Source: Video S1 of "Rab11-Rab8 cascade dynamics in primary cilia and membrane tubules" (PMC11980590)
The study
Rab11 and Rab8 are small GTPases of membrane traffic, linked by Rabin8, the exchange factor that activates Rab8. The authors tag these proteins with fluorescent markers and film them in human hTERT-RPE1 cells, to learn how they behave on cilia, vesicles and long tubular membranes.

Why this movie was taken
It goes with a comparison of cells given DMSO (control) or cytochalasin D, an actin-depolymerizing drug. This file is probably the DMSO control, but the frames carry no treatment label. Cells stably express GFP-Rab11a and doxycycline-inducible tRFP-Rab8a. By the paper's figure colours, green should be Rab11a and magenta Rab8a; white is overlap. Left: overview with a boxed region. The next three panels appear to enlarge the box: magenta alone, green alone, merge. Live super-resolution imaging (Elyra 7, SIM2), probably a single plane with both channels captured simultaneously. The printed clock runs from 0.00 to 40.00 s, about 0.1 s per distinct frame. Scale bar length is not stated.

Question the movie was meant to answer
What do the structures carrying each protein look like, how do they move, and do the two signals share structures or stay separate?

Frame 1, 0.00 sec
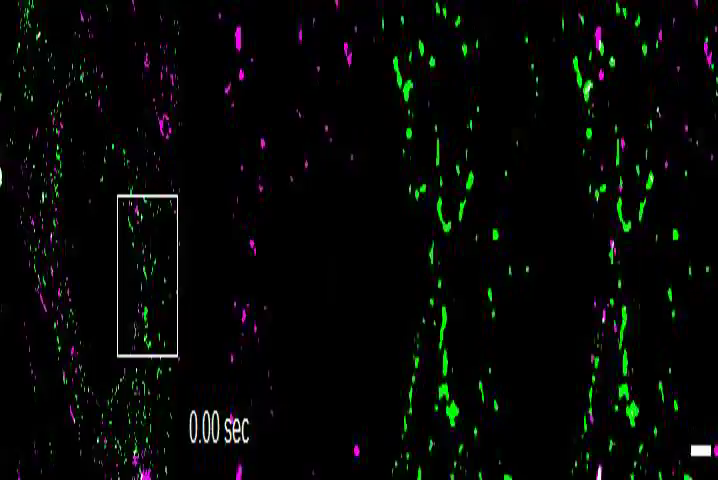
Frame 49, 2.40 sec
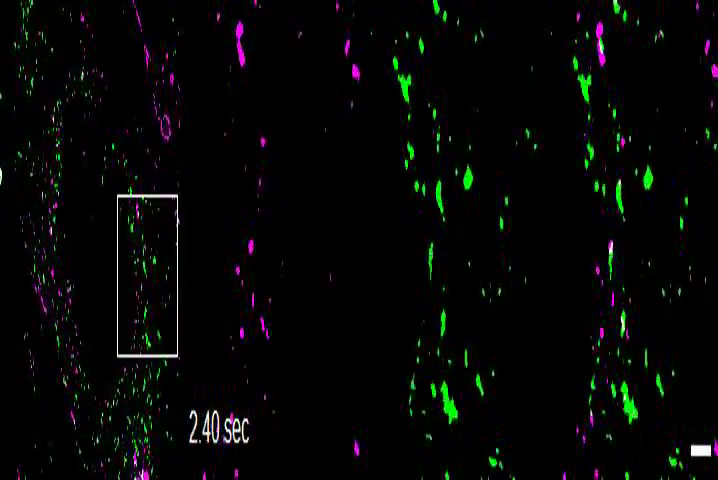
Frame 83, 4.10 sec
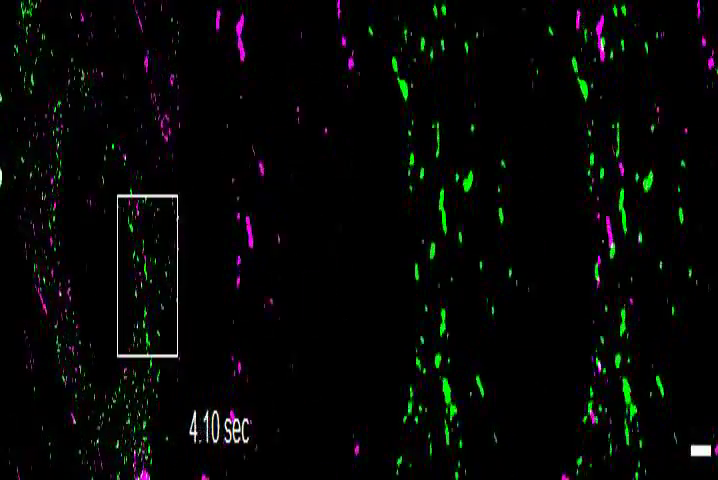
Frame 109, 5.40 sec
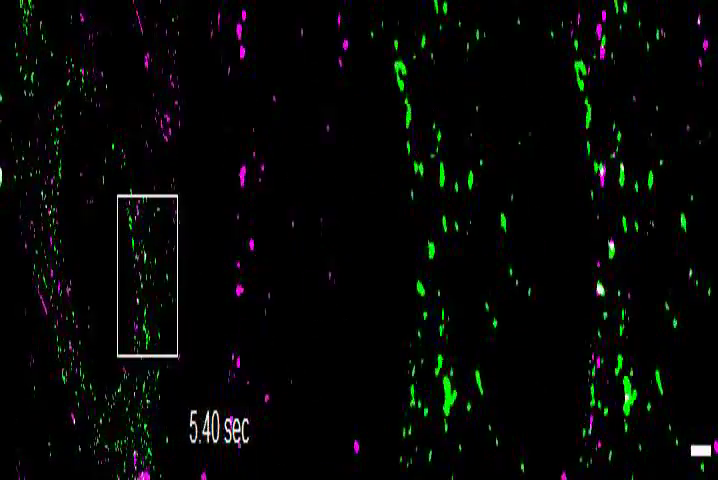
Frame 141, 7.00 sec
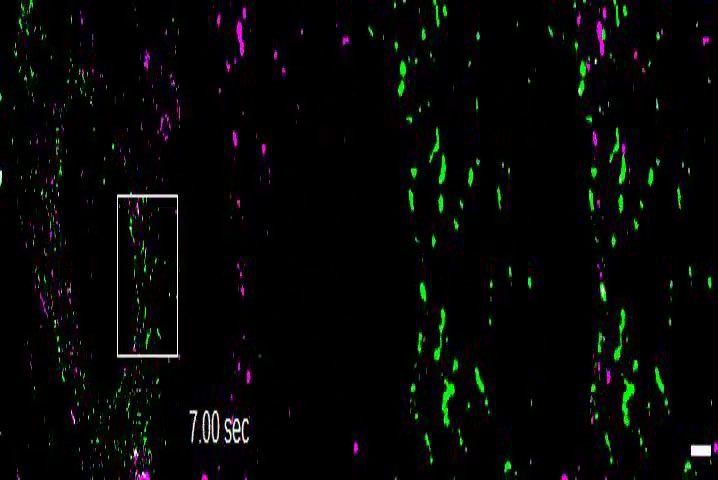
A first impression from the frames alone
Rab8a tubule extends from a Rab11a structure, breaks, and leaves a Rab8a cap behind. Frames: at 4.1 s a Rab8a tubule points away from a Rab11a body with a small overlap at its base. By 5.4 s a Rab8a cap still overlaps Rab11a and separate Rab8a lies farther up the row. The notes follow the break between 4.2 and 4.3 s. Inference: this is the best candidate here for a Rab8a carrier being pulled from a Rab11a-contacting membrane, with the break inside the Rab8a part and not at the Rab11a boundary. Two docked Rab8a carriers separating would look similar.

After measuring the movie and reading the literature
Passing Rab8 carrier mimics a breaking tubule
In this one event, what looks like a Rab8 tube growing from a Rab11 structure and snapping is best read as a separate Rab8 particle that travels up the row, overlaps for about half a second with a Rab8 patch already sitting there, and moves on, leaving a patch of similar size.

Three things cannot be tested with this file: whether the Rab8a objects ever share a membrane, whether they overlap only in depth, and what they move along. No membrane or lumen marker, depth stack or microtubule label was recorded. What follows is about positions and shapes, in one cell.

The first reader saw a Rab8a tubule grow from a Rab11a body, break within its Rab8a part and leave a cap. The frames show that picture. The signal lengthens from 16 to 32 px between 3.8 and 4.1 s and is two pieces at 4.2 s.

The preceding second changes the meaning. A Rab8a spot was at that position from the first frame, with a dropout near 0.8-0.9 s. A second Rab8a object, clearly separate at 2.9-3.5 s, climbs the row, crosses the Rab11a body's position and joins the cap at 3.6 s. After six joined frames a piece of similar size continues the same way, at 35 px/s against 41 before. Areas are 48+52 px in and 61+50 px out. The first reader's own refutation, two Rab8a objects beforehand, is met.

A second case supports this reading. In that row, 2 of 2 strict merges over 40 s are followed by an upward-leaving piece within 1 s; the other, at frames 521-535, has 95+42 px in and 80+44 px out. Against generality, one of the row's three splits had no preceding merge, and 7 of 12 Rab11-touching splits in the whole panel had none. So I claim these two events only, and the second is crowded.

Other results also cut against a plain fly-by. The joined form is larger or brighter than its parts in both events, and the carrier slows in contact. Motion smear is plausible with Burst-mode reconstruction, but its test was not significant (p=0.053). The cap fluctuates, does not overlap Rab11a just before contact, and drops out by 5.9 s, so it is no steady Rab11a-bound structure. Brief fusion and fission, or a swap of identities, remain possible.

The paper's main figures and Figure S5 show no such event; the text only allows that small Rab8 vesicles may fuse with larger membranes. Its other movie could not test it. Kiss-and-run of Rab11 and Rab5 vesicles on sorting endosomes is the nearest published behaviour. Interest is low: the frames are real, but carrier birth and tubule breakage are not supported once the second object's arrival is included.

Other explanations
1. Tubule pulled from a Rab8/Rab11 membrane and cut inside the Rab8 part (first reader). For: elongation and a gap within Rab8 at 4.1-4.2 s. Against: an object of matching size arrived 0.6 s before the break, and the cap is not depleted. As first formation of a carrier: 0.04.
2. Transient fusion then fission (kiss-and-run). For: six and seven joined frames in 2 of 2 events, slowing, stretched and brighter joined form. Against: no membrane marker, clipped display, similar sizes in and out. 0.25.
3. Identity swap: the arriving object stays and the old cap leaves. For: similar sizes make it invisible, and no colour or brightness mark separates the two. Against: only the similar speed before and after. About 0.15, overlapping with 2 and with docking.
4. Reconstruction or threshold artefact only. Against: objects persist for seconds in registered panels. 0.02 for the event; 0.4 that smear exaggerates the length at 4.1 s.
5. Overlap in depth. Cannot be excluded; included in the best explanation.

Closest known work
Nearest: PMC9359993 (passages opened). Rab11 and Rab5 vesicles perform kiss-and-run on SNX1 sorting endosomes in C. elegans and HeLa cells, with residence in steps of about 7 s and 4 s. Same: a vesicle arrives, stays and leaves a standing compartment. Differs: Rab8 carrier at a Rab8/Rab11 site, 0.6-0.7 s contact, no evidence of fusion or cargo flow. Left as new: only that two such short Rab8 encounters are visible here.
PMC7199855 (passages opened): live Rab8a tubules with GRAF, MICAL1 and the Rab11-binding WDR44 in contiguous segments. No passing-carrier event in the passages read.
PMC11980590 (source, passages and all main figures opened): suggests small Rab8 vesicles may fuse with larger membranes; does not show this event.
PMC3091875 (abstract start only; not opened): fission of tubular endosomes, the kind of process the first reader inferred.

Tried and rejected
Whole-panel merge/split counting: 28 splits in the main movie, 16 preceded within 1 s by a nearby merge (time-shuffled mean 3.8); of 12 touching Rab11, 5 preceded (null 1.1), so 7 of 12 had no preceding merge. It recovers the known event, but neighbours flickering across threshold also count (first row of), so it neither proves many encounters nor excludes splits without arrival. In movie 3 (554 splits, 1097 merges) the count is swamped by beaded tubules. The stricter row-only counter gives 2 merges and 3 splits. Length against step size was not significant. Distances are in pixels because the scale bar is unstated and the panels look stretched.

